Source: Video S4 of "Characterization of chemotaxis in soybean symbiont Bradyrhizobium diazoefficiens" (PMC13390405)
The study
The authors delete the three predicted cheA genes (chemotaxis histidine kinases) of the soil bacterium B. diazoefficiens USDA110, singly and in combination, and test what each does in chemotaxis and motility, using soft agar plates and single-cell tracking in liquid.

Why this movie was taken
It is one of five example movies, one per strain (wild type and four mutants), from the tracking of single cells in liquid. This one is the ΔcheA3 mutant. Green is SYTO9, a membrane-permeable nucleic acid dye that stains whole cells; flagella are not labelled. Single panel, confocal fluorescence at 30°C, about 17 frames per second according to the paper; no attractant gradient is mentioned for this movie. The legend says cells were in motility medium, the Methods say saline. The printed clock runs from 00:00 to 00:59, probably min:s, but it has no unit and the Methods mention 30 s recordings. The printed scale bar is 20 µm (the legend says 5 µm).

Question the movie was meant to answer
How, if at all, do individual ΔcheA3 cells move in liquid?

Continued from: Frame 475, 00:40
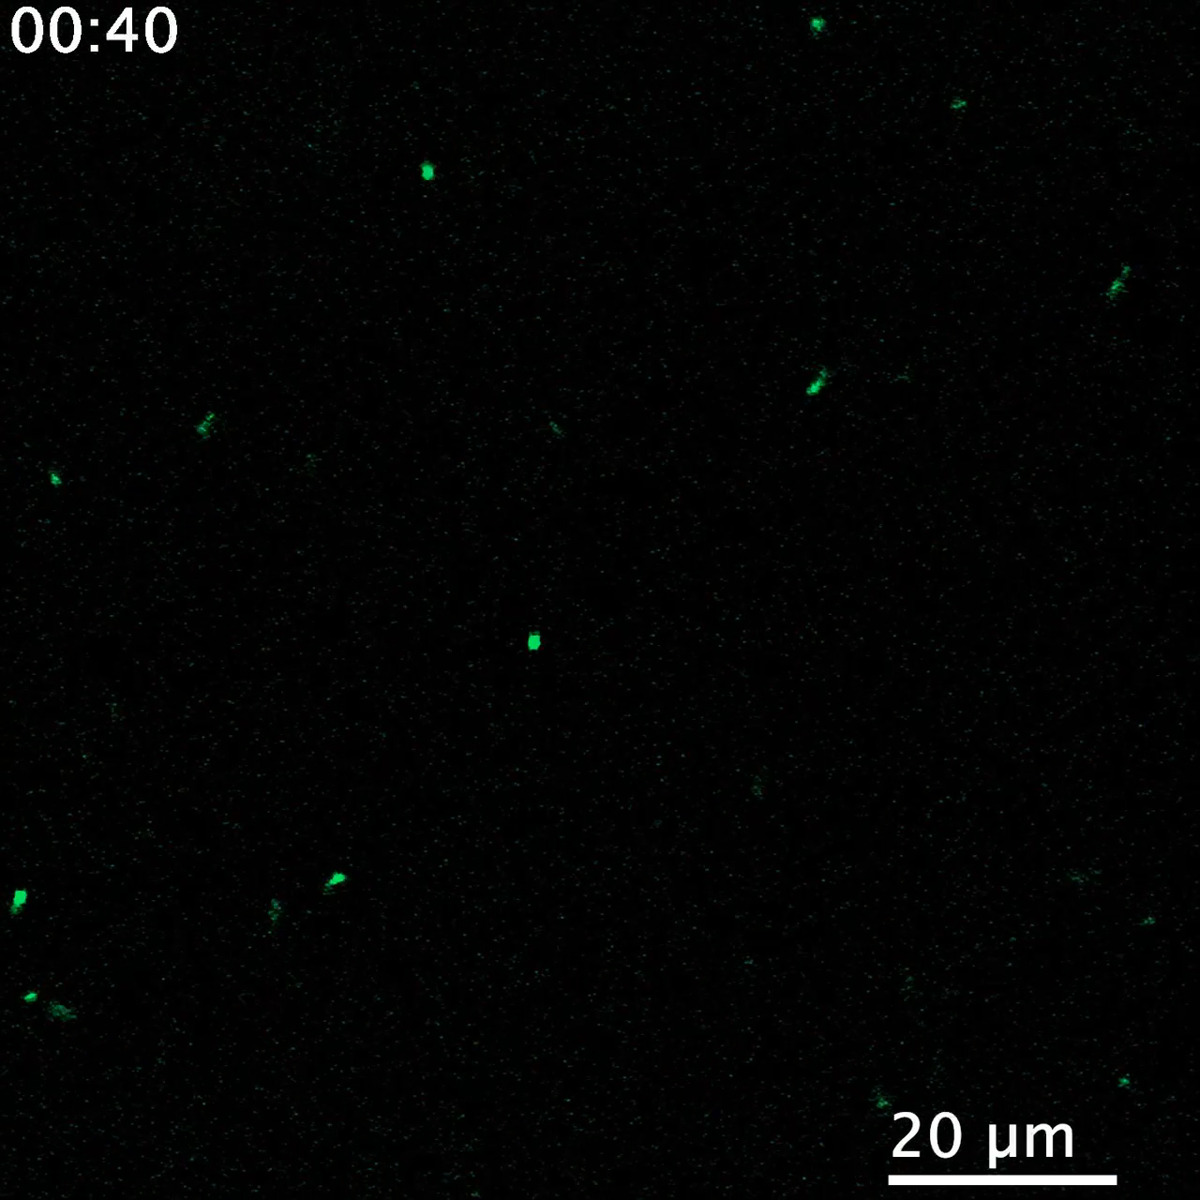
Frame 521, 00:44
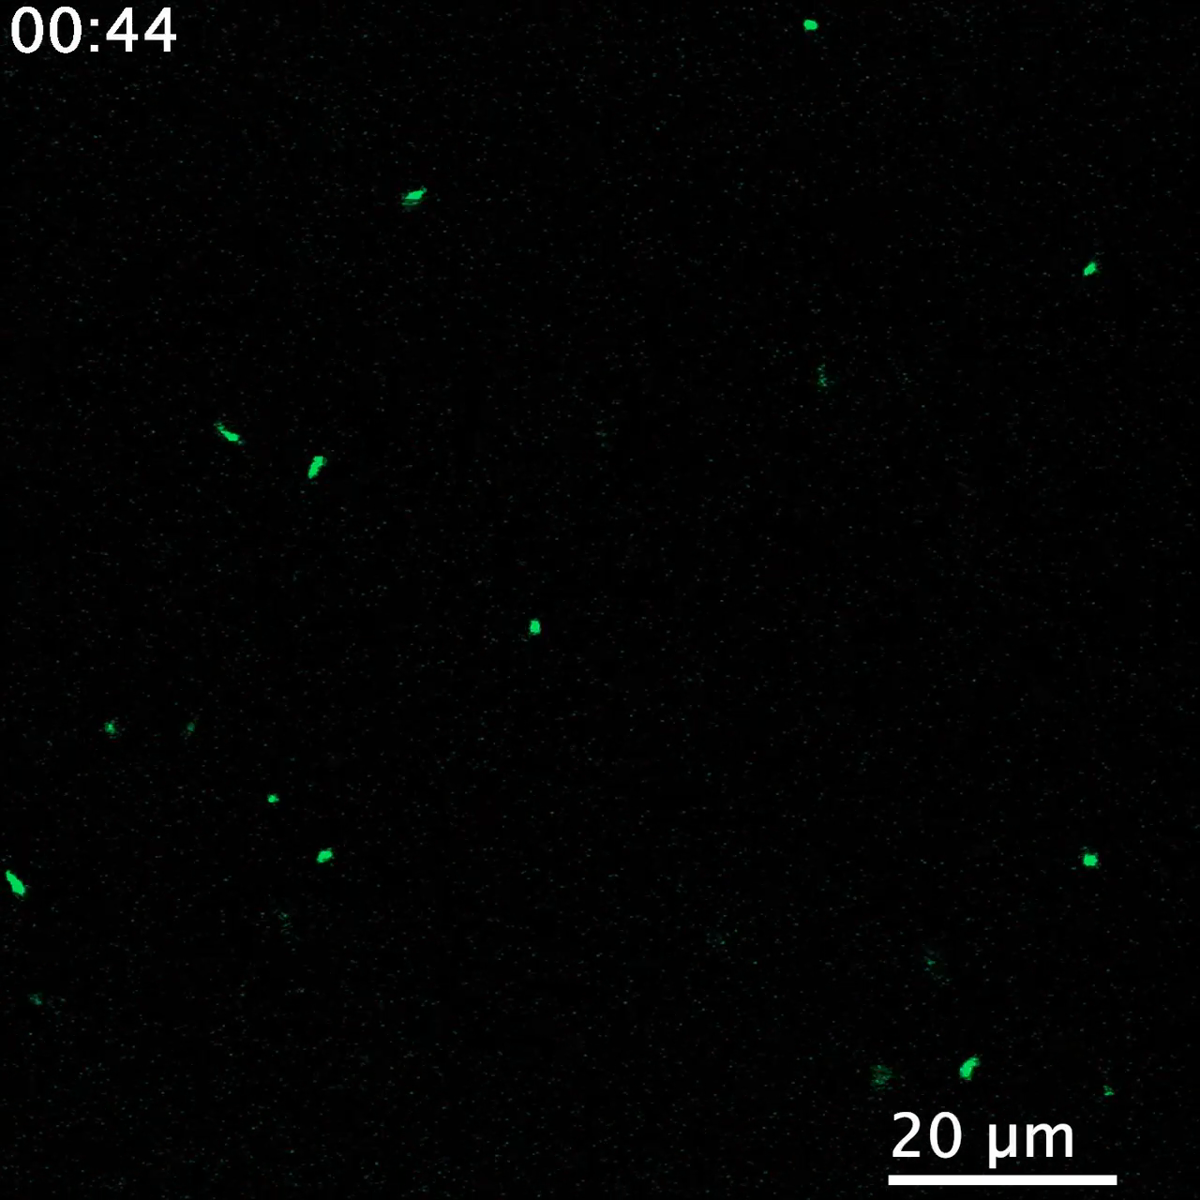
Most ΔcheA3 cells are still wandering thermally, with one probable slow swimmer. Beside the long rod in the upper right, a second rod sharpens from haze and moves steadily toward it, about 6 µm in under a second, with its axis mostly along its path. Diffusion would carry it about 1 µm, so a flagellum is probably pushing, though at only 7-8 µm/s. It fades on reaching its neighbour.

Over about 4 s, a dozen matched cells shift roughly 0.4-2.5 µm, with an r.m.s. near 1.7 µm. That gives about 0.2 µm²/s, slightly below earlier values but within the scatter of such small samples.

At the left, two faint cells 7 µm apart each fade and return, while neither moves more than about 1.5 µm. When only one is in focus, the pair could mimic a jump. A compact cell nearby arrives abruptly, then stays within about 1.5 µm for 2 s, as does a rod above the scale bar that then shifts under 3 µm.

The upper-left rod passes through haze and re-emerges turned by roughly 90°, having moved only about 2 µm, which fits thermal rotation with tilt. Two single flashes have no traceable path.

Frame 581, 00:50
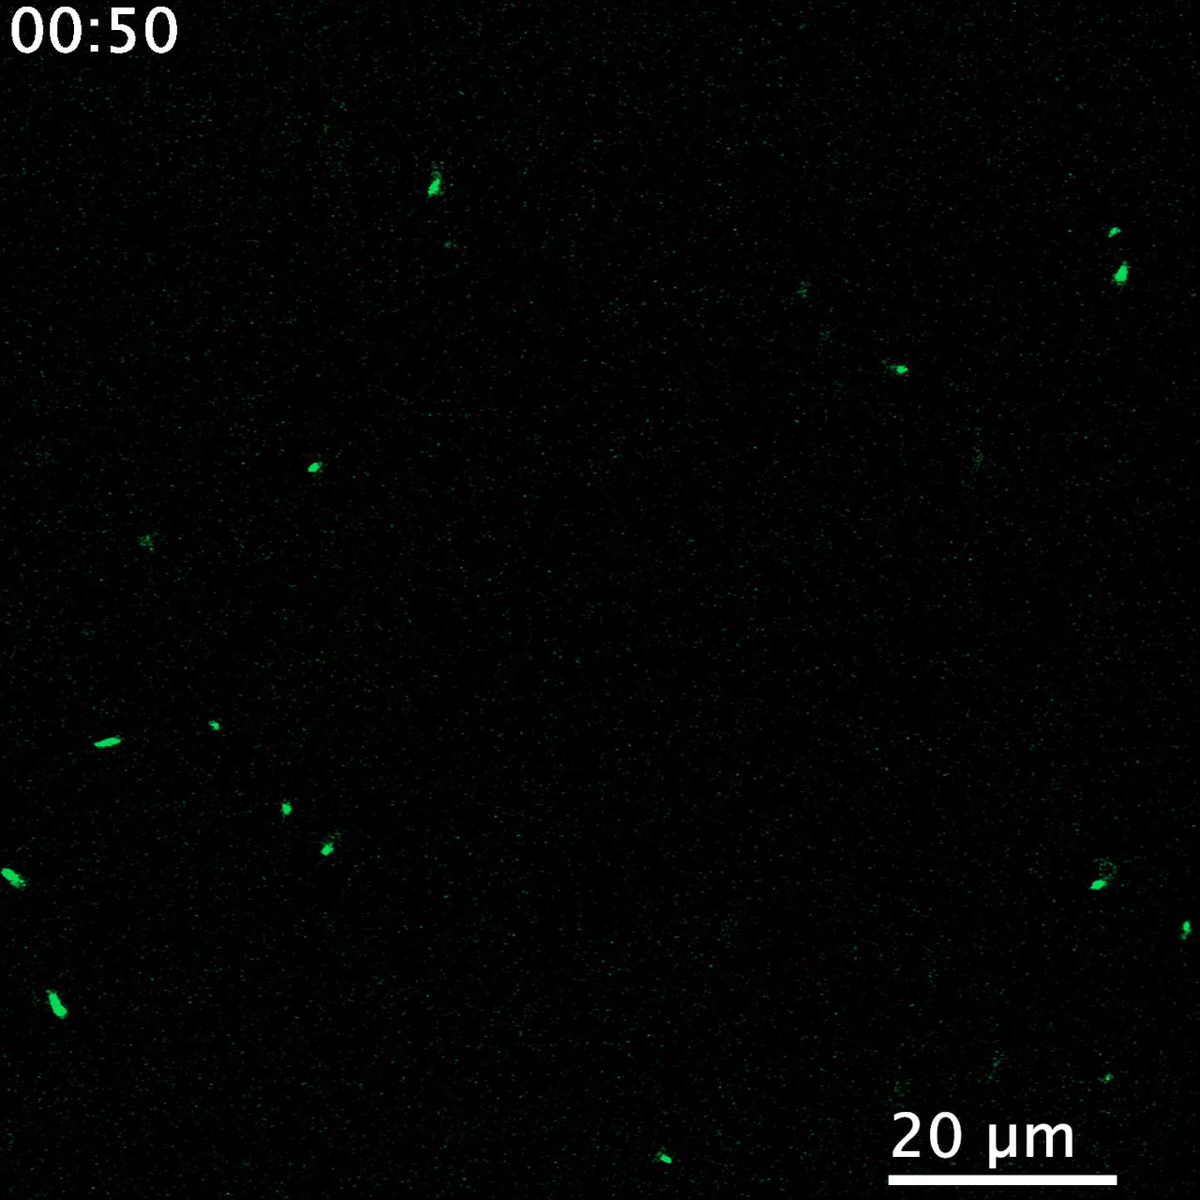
Most ΔcheA3 cells still move without evident propulsion, but near the end one swims. Near the upper right a thin upright rod runs toward the top along its own axis, about 11 µm in half a second, near 22 µm/s, blurring midway as it leaves and re-enters the plane.

Over about 5 s, eleven matched cells shift about 0.2-2.8 µm, with an r.m.s. near 1.8 µm, or roughly 0.15 µm²/s. My estimates tend to fall over longer intervals, so the short-interval values near 0.35 were probably inflated by tilt and centring error, while long ones favour cells that stay put. The upper-left rod remains within about 1 µm yet keeps rotating, so chance or drag from a nearby surface is likelier than rigid attachment.

At the left, a faint cell sharpens, stands upright, then swings nearly level by roughly 70° while shifting just over 1 µm, fitting thermal rotation. The full-length rod at the lower left emerges from haze visible for several seconds, as does a compact cell in the upper right.

The central cell and a rod at the upper left disappear within about a second; sinking or swimming away could explain either.

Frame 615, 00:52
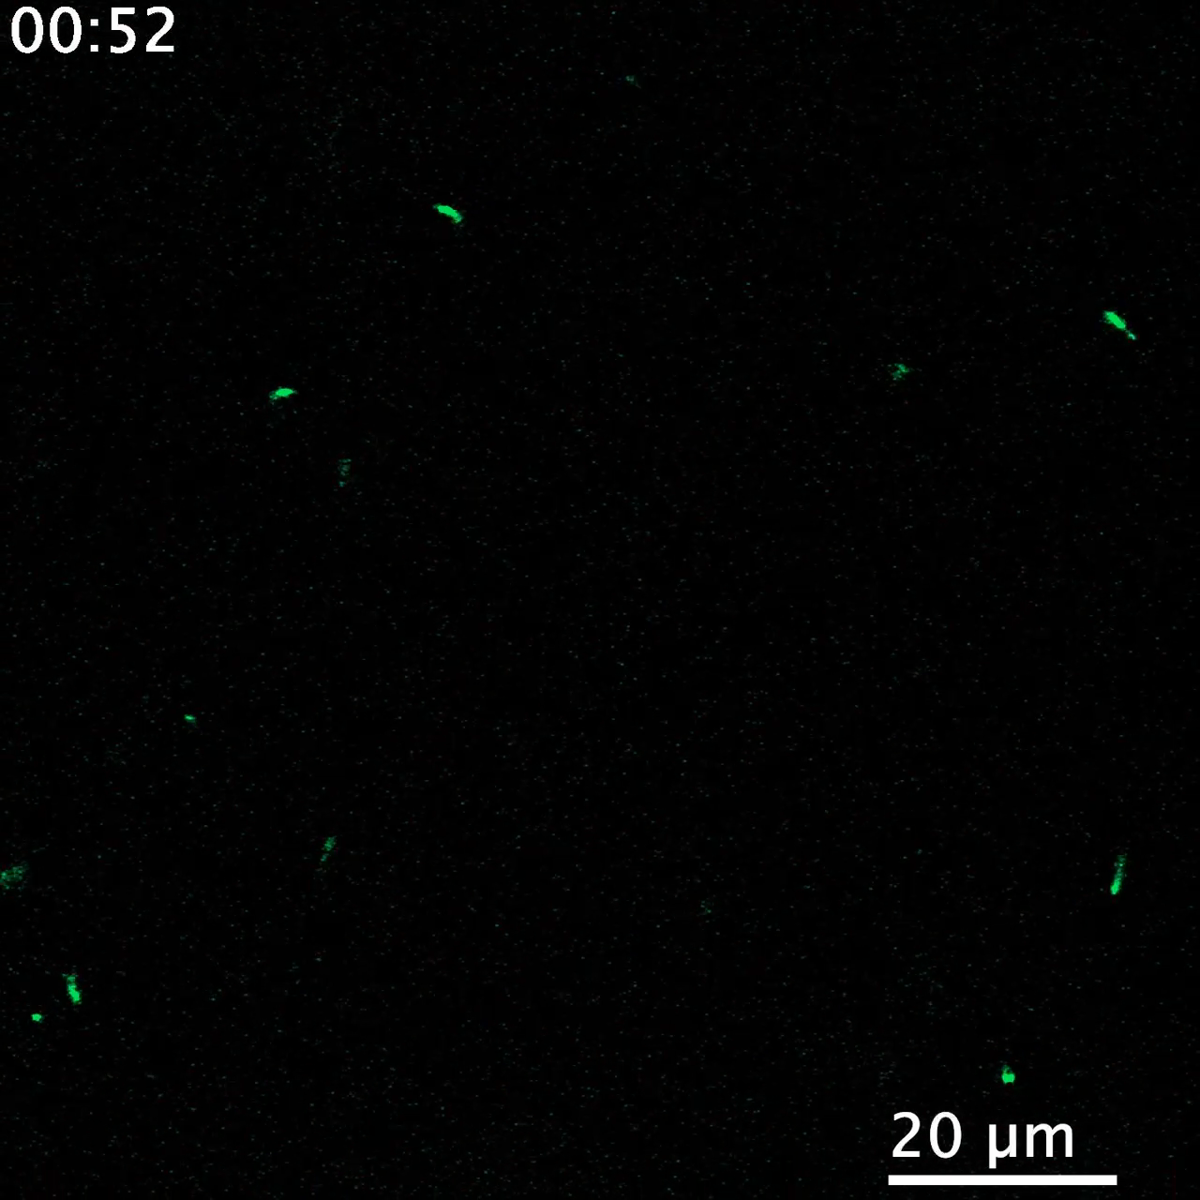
The upright swimmer of the last note is seen once more, about 2-3 µm farther along its line, and then leaves the plane; no other ΔcheA3 run can be traced in this interval. The remaining cells move mainly by thermal motion. Over nearly 3 s, nine matched cells shift roughly 0.1-4 µm, with an r.m.s. near 2 µm. One rod near the upper right accounts for much of this: it fades to haze, drifts about 4 µm and sharpens again. Without it the spread is about 0.2 µm²/s, in the usual range, and its pace is slow for a run.

Rotation and depth explain most other changes. The lower-right rod goes from a compact profile to over 3 µm and swings back and forth past vertical while its centre moves under 2 µm. Above the scale bar, a hazy cell sharpens nearly in place. At the upper left, a rod appears abruptly about 8 µm from a dimming cell, but that cell persists as haze, so this is not a jump; the newcomer then barely moves.

Brief sightings near the top and right of centre have no traceable path.

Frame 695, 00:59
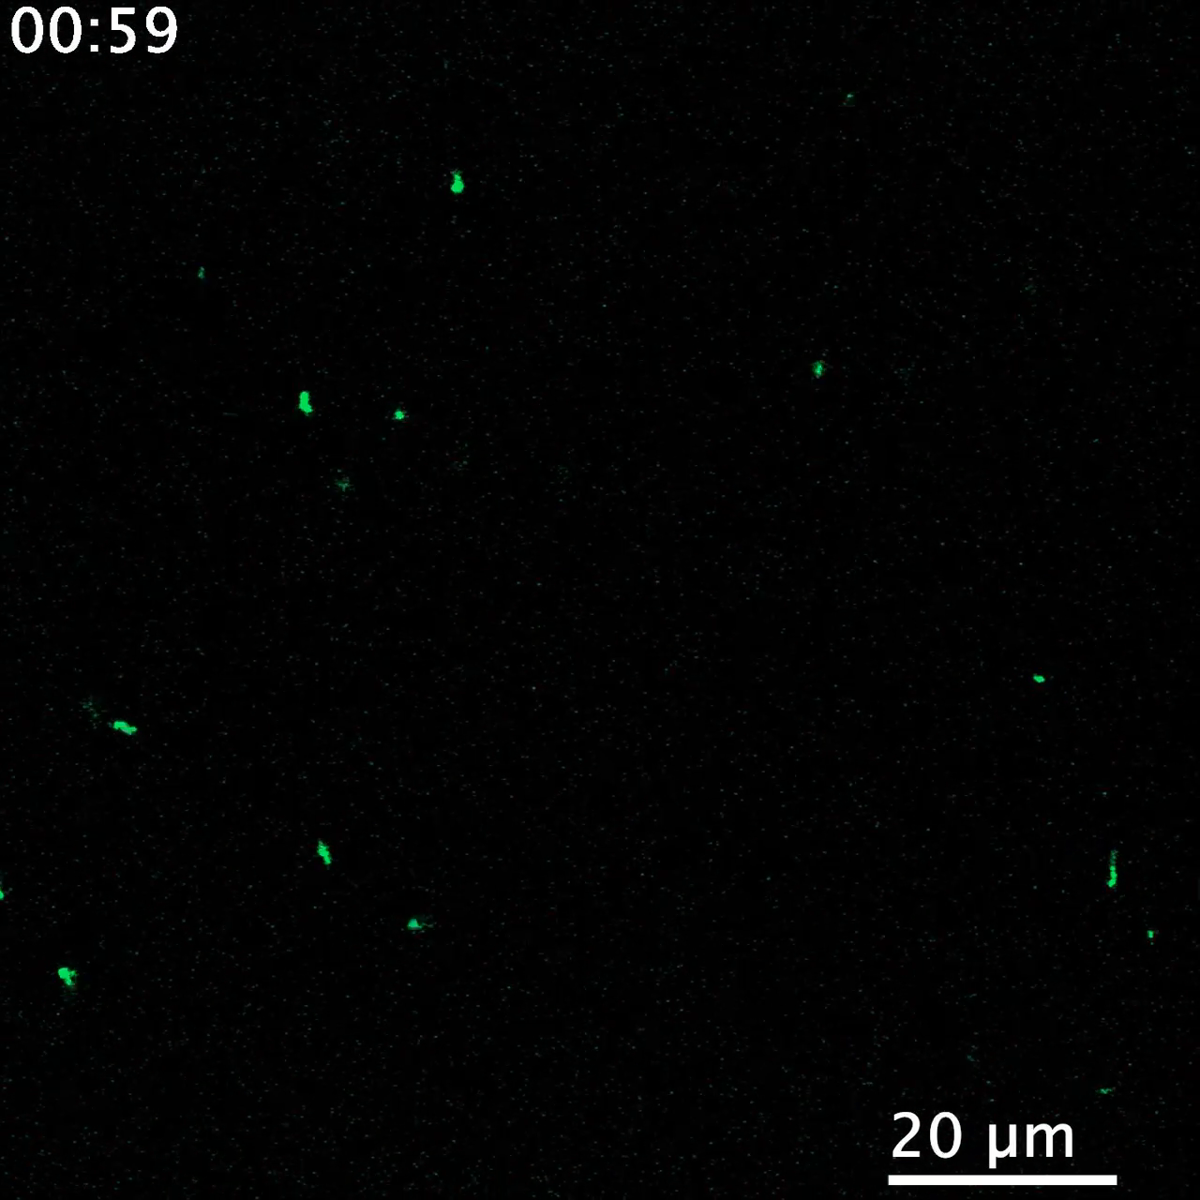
The ΔcheA3 cells finish as they began, a mostly thermal population with a few swimmers. Early in these 7 s, a rod near the upper right runs lengthwise along its axis at about 17 µm/s. At nearly the same time a cell at the upper left lingers within about 1.5 µm for a third of a second, then moves off about 6 µm in half a second, near 12 µm/s. One cell thus passes from near rest to swimming, so a still cell need not have lost its flagellum.

Ten matched cells shift roughly 0.5-3.6 µm, with an r.m.s. near 2 µm, or about 0.14 µm²/s. If the recording really lasted 30 s, all rates would double, and the slow ones would still fit diffusion. The lower-right rod swings by roughly 70° and back while its centre stays within about 2 µm. At the left, a compact cell fades as its hazy neighbour sharpens 6-7 µm away, so this is not a jump.

Overall, propulsion and reversal both survive without CheA3. How often cells swim or turn compared with wild type cannot be judged here, because swimmers leave the focal plane within about a second.

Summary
In other work, CheA kinases pass chemoreceptor signals to CheY, which changes flagellar rotation. They normally steer the cell, while rotary motors propel it. With no stated gradient, this movie can test only unguided motility.

From 00:00 to 00:59, most ΔcheA3 cells in view moved without evident propulsion. They turned, tilted through the focal plane and shifted about 1.1 µm in 1 s and 1.9 µm in 4 s, in mixed directions. That fits Brownian motion of free rods, at roughly 0.15-0.35 µm²/s. Among them, at least a dozen cells swam, from the first two seconds (00:02) to the last interval, at about 8-31 µm/s. Three did so in quick succession near 00:10, and the longest clear run covered 30 µm in 1 s at 00:25. Most paths were straight or gently curved, but cells at 00:22 and 00:28 stopped and reversed. No lasting change in behaviour appeared. Rates depend on the clock reading in seconds.

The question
The movie answers this in part. ΔcheA3 cells swim, so CheA3 is not needed for propulsion. Their fastest runs, about 25-31 µm/s, match the 29 µm/s reported for wild-type cells (PMC4823718). They can also stop, reverse and change heading, so CheA3 is not essential for turning. Whether its loss alters how often cells swim or turn is not shown: swimmers leave the thin focal plane within about a second, and there is one movie per strain. The paper's wild-type movie also shows many slowly drifting cells alongside swimmers of broadly similar speed, so the idle majority here cannot be blamed on the deletion. Cell lengths support the printed 20 µm bar, since a 5 µm bar would make most rods implausibly short.

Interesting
1. Some cells switch between rest and swimming. One near the top hovers for about 0.3 s before reversing (00:28), and one at the upper left lingers, then moves off (after 00:52). Some idle cells may therefore be pausing, not lacking flagella. Confidence is moderate: motion through depth could imitate a short pause. Flagellar staining with volumetric tracking, in mutant and wild type, would separate these.

2. Rods differ in length, from about 1-2 to nearly 4 µm. The long ones may be cells near division, and the two-lobed upper central rod at 00:11 hints at this. I am confident that long cells exist, but not that they are dividing, because tilt and uneven scanning distort profiles. A membrane stain and time-lapse would tell.

3. Some cells seem to stay near one place. A lower-right rod lies within about 4 µm across 00:11, 00:22, 00:35 and 00:59, although free diffusion at 0.3 µm²/s would typically carry it 7-8 µm. A nearby surface or loose adhesion could hold it. Confidence is low: chance, a swap of cells, or the fact that only cells staying in focus can be followed remain possible. Continuous 3D tracking at different heights above the glass would test this.

